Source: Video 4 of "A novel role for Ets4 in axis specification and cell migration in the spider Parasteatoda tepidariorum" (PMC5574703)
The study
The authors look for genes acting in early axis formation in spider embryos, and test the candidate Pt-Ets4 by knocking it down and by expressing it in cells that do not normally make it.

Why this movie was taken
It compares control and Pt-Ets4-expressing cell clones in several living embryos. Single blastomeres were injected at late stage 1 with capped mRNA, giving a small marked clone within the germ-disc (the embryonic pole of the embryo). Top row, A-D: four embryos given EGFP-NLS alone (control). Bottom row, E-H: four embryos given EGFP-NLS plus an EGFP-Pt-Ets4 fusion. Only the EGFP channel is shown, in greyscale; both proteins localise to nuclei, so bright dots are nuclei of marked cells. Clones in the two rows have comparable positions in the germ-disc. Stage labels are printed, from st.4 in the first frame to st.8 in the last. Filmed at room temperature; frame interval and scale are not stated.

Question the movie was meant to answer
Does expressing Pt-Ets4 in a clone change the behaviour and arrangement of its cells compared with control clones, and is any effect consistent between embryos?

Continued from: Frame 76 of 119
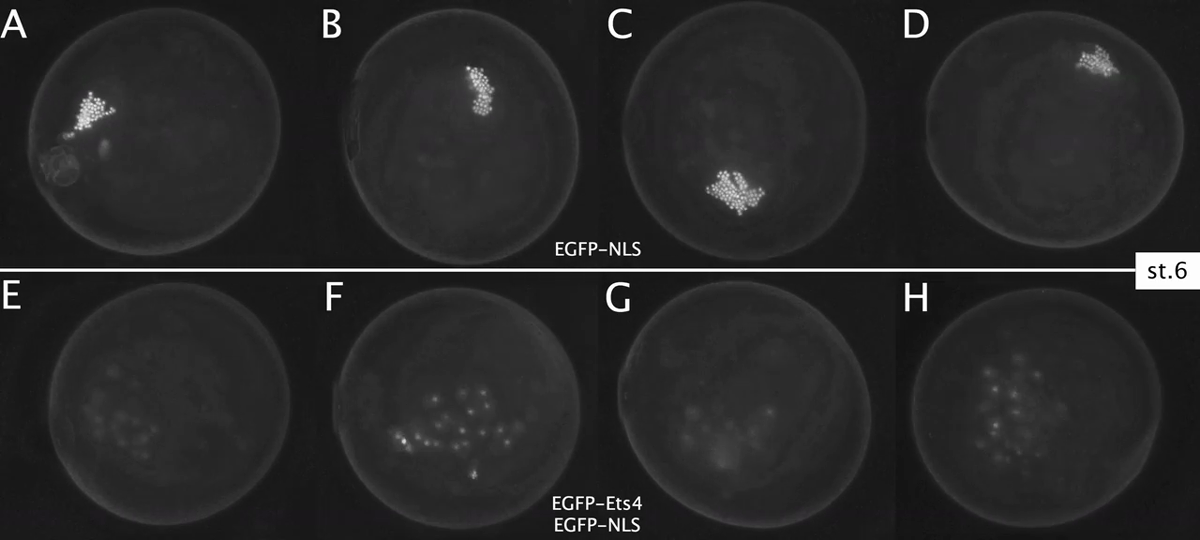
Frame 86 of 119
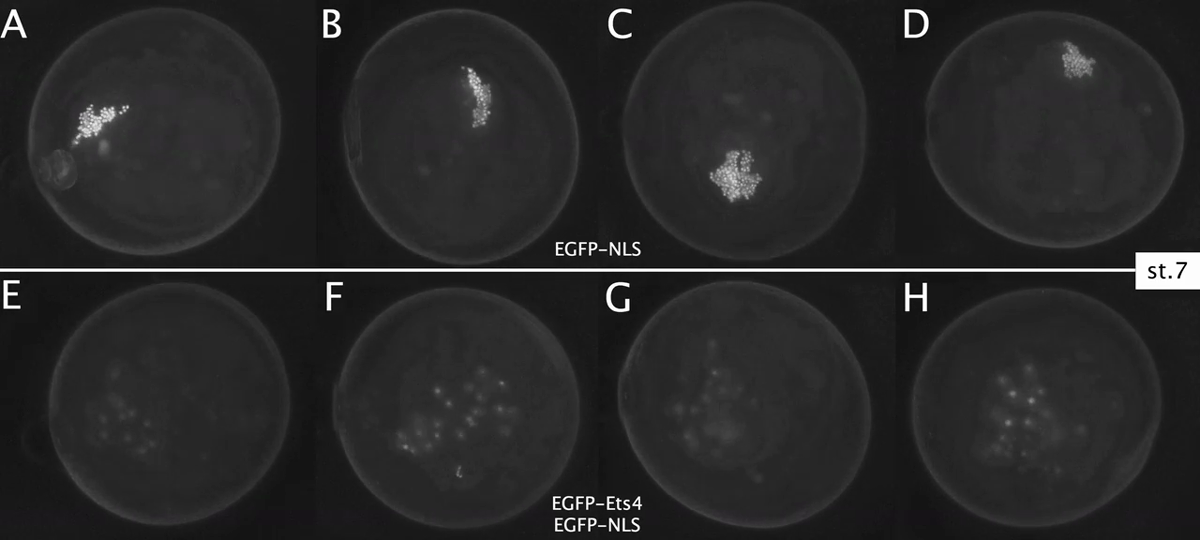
Control cells now rearrange as parts of one sheet at stage 7, when, from other work, the opened disc is becoming a germ band. Clone A draws out into a tapered file at one end and B lengthens slightly, while C lengthens along its former short axis and D stays compact, so tissue shape changes without scattering the clones. The cleft in C persists, probably occupied by unmarked neighbours. Mitosis continues: C's flank turns diffuse mid-interval, then recovers many small nuclei.

Ets4-expressing cells remain dispersed and change neighbours individually. The bright spots at F's end loosen further as other nuclei regroup on the opposite flank, G's nuclei spread away from its blurred core, and H stays a loose group with dim nuclei at its flank. This supports motile, probably sub-epithelial cells that no longer follow the sheet. F still has only about 20 nuclei, consistent with slowed cycling.

F's curved bright cluster persists, isolated from the moving nuclei around it and without resolving into ordinary round nuclei, so a dying cell or debris remains the likelier reading.

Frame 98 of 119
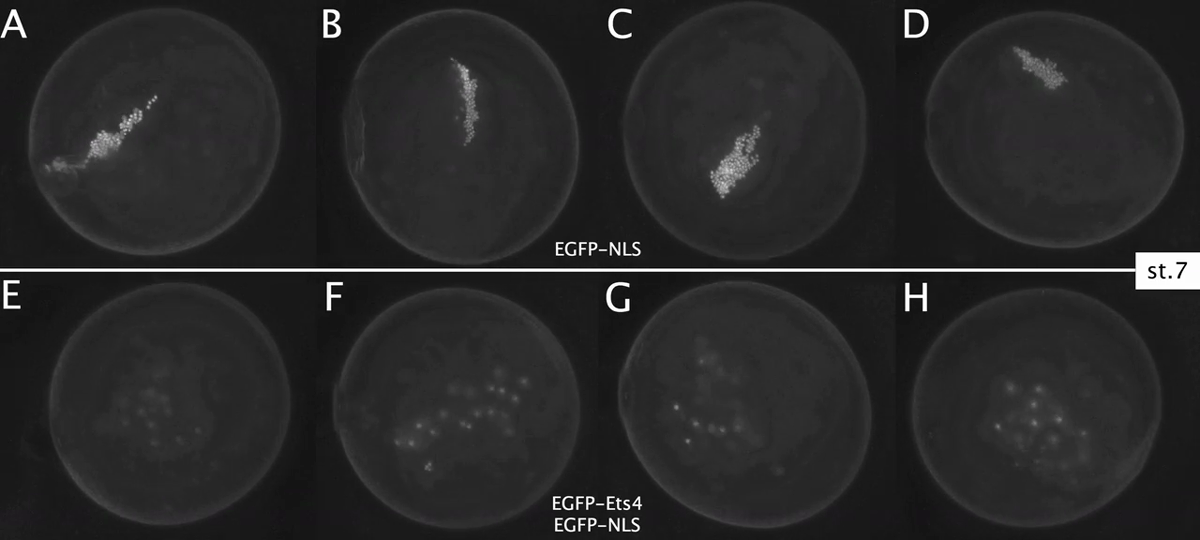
Control clones are being drawn into bands as the epithelium remodels during stage 7. A stretches into a long strip ending in single files of nuclei, B thins and lengthens, C's cleft narrows as its patch becomes oblong, and D elongates from a compact patch. Narrowing with lengthening in all four suggests that cells exchange neighbours within the sheet (convergent extension-like intercalation) while staying attached, probably as the germ band forms. The body axes can't be read here. Late diffuse cells in A suggest that mitosis continues.

Ets4-expressing cells don't form such bands. F's separate nuclei shift into a loose arc, E's faint nuclei spread toward the middle of the visible face, and H stays scattered. In G, the blurred core fades while several nuclei sharpen and line up in an open row, so blur is not a fixed feature of these cells; some have probably moved nearer the surface. Sharp nuclei alone need not mean re-entry into the epithelium, because wide spacing persists. Nuclear numbers still rise little.

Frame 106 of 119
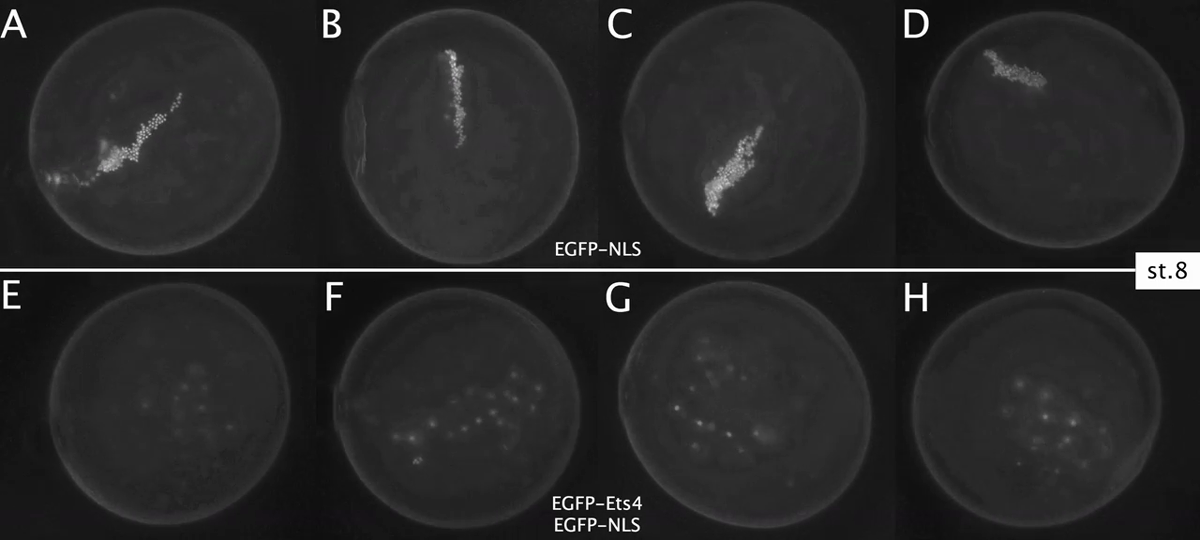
Control cells continue to intercalate within the epithelium as stage 8 begins, so each clone becomes a narrower, longer strip while its nuclei stay packed side by side. C changes most: its cleft closes and its oblong patch becomes a tapered band. A's file extends further, B straightens, and D thins as it drifts. This fits continued germ-band formation, with attached cells exchanging neighbours in a common direction. Part of A's thick end turns diffuse and largely re-forms nuclei, so division goes on within the strip. The same strip then slides clear of a blurred spot that lay against its other flank earlier and has itself barely moved, so the sheet has passed over a deeper, probably yolk-associated cell. Two dim spots beside B may also be deeper cells.

Ets4-expressing cells share the same embryos' reshaping but not this close packing. F's arc straightens into a loose, broken row, G's blurred group separates into more distinct nuclei, and E and H shift partly as groups while changing spacing. "No longer follow the sheet" was therefore too strong: movement of overlying tissue or yolk may still carry them. Nuclear numbers show no clear rise, consistent with slowed cycling.

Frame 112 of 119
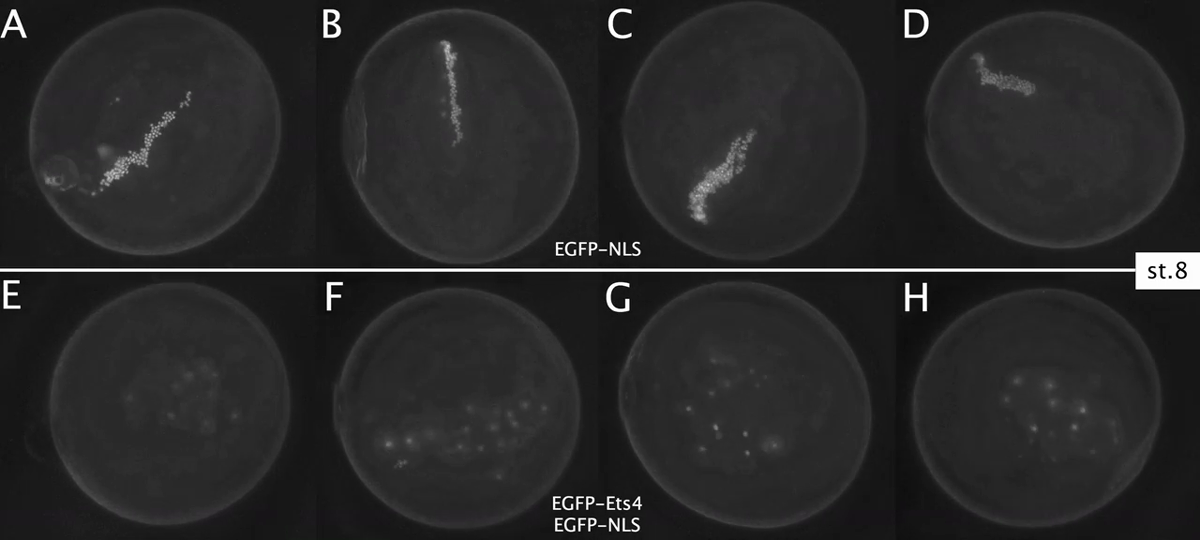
Control cells keep intercalating within the epithelium at stage 8, now refining bands rather than building them. Clone C slides toward the edge of the visible face and bends at its leading end. Small gaps open among nuclei at its other end, probably where unmarked neighbours are slotting in, so even attached clones mix locally. A's strip narrows and pulls away from the blurred spot, which stays nearly in place, as fits a deeper cell not bound to the sheet. B and D change little.

Ets4-expressing cells still swap positions individually. In G the open row breaks up within this short interval, and its sharp nuclei spread into a loose ring. That row was therefore a passing arrangement, which weakens any idea that those cells had rejoined the epithelium. F's nuclei shift into a flatter, scattered belt, H's reshuffle, and E's stay dim but no fainter than before while the group drifts further across the embryo. Nuclear numbers show no clear rise, so slowed cycling remains plausible.

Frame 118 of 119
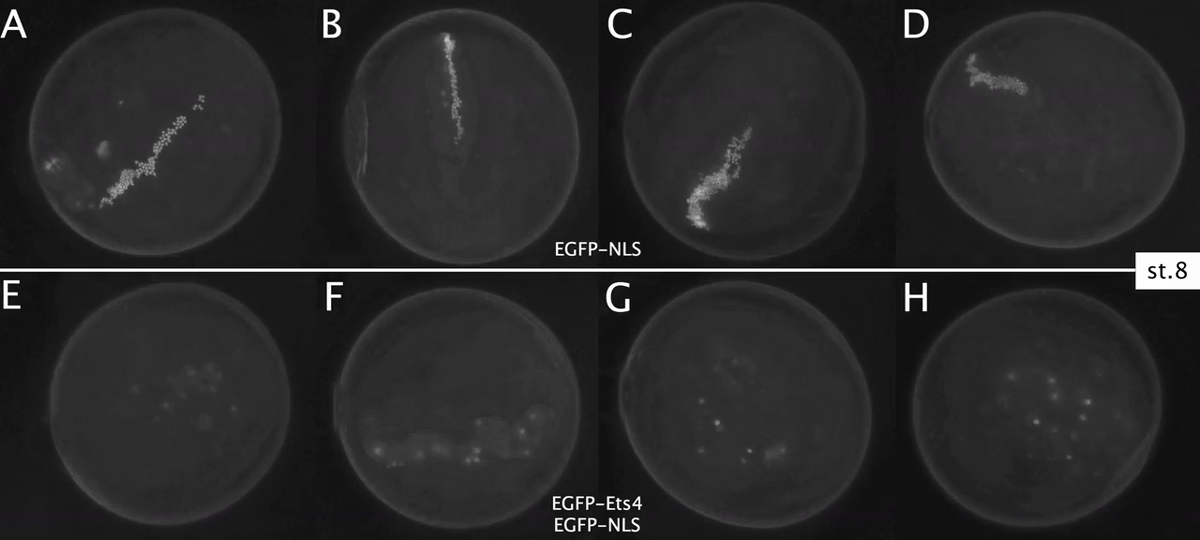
Control cells still divide inside an intact epithelium at stage 8. In A's thick end, a patch of nuclei turns diffuse and then largely resolves into close-set nuclei without the strip breaking up, so mitosis and band formation coexist. A few cells at its far tip sit slightly apart, probably with unmarked neighbours between them. The blurred spot beside the strip changes shape but hardly moves, as a deeper cell might. C bends further and the gaps at its narrow end widen, so local mixing with neighbours continues; B and D barely change.

Ets4-expressing cells stay scattered. F's nuclei settle into a flatter belt, and broad, rounded haze now surrounds them. This could be EGFP released in mitosis or large, spread or yolk-associated cells seen at depth; no new nuclei resolve, so it doesn't overturn slowed cycling. G loses some distinct nuclei while one large bright body persists, and E and H mostly keep their spacing.

By the end, all four controls are cohesive strips and all four Ets4 clones are dispersed. Ets4 expression therefore consistently disrupts epithelial cohesion, probably through delamination and migration, though depth remains inferred.

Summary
The spider germ-disc is an epithelium whose cells divide and rearrange while remaining attached. At stage 4 (frame 1), all eight clones are small, open families of roughly 8 to 20 nuclei. Control cells divide in local patches, with EGFP spreading during mitosis and returning to more, smaller nuclei, while the clones drift with the disc. Through stages 5-6 they remain coherent. During stages 7-8 (about frames 86-118) all four lengthen into strips, from about 1-2 times longer than wide to about 3-7 times, probably by intercalation as the germ band forms.

Ets4-expressing cells also divide early, but E, G and H blur and crowd by frames 18-22, and F begins to at about frame 26. By frame 44, F and H lose their order, and by frame 60 all four clones are dispersing. Their nuclei then change neighbours individually and stay scattered to the end. The likeliest sequence is that Ets4 cells constrict at the surface, sink beneath the sheet, loosen from one another and then migrate. Every image is stored twice, and no clock is printed. If stage 5 lasted the 9-10 h reported at 25°C (PMC9353575) or the roughly 13 h shown by the clock in Video 3, each new image is about 30-45 minutes after the last, so rates here are only rough.

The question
Yes: Ets4-expressing clones lose cohesion and disperse in all four embryos, while all four control clones stay cohesive. The movie answers this clearly for cell arrangement. Frame 1 shows similar starting clones, frames 18 and 44 the divergence, and frames 86 and 118 the consistent outcome, although timing and final pattern vary.

It answers only partly how this happens. Soft, dim nuclei and neighbour exchange suggest delamination and migration, but depth, cell outlines and adhesion are not shown. Companion movies of the same study fill part of that gap: membrane-labelled Ets4 cells narrow at the surface and vanish from it within several hours while a control clone stays (Video 2), and another Ets4 clone blurs at stage 4, then scatters (Video 3). Damage to some cells is not excluded, since F's ends carry lumpy or fragmented bright bodies. EGFP-NLS controls for injection and label, but not for overexpressing another transcription factor. Nor does the movie show that Ets4 does this in the cumulus cells that normally make it.

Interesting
1. Ets4-expressing cells probably slow or leave the cell cycle. F goes from about 15 to 20 nuclei and stays there, and H does not rise above about 20, while control C goes from about 20 to 75 or more and B from about 15 to 45 by frame 60. Confidence is moderate, because deep, dim or dying cells could be missed, although the Video 3 caption also reports that Ets4 cells stop dividing. Counting nuclei in 3D, with phospho-histone H3, EdU and cell-death staining, would test this.

2. The response starts at different times: E, G and H blur before F, whose ends also differ. Ets4 dose or local disc signals may set when cells detach. Confidence is low, as focus and label strength also vary. Graded mRNA doses, with separately coloured Ets4 and nuclear markers, could separate these causes.

3. Dispersed cells may still be carried by tissue reshaping. F's nuclei end in a broad belt (frame 118) while attached control clones form narrow strips, so overlying tissue or yolk could be moving them. Yet control A's strip slides right past a nearly stationary, probably deeper spot (frames 92-106), so a sheet need not drag everything beneath it. Confidence is low to moderate. Light-sheet tracking of marked cells together with labelled epithelium and yolk would distinguish towing from active migration.

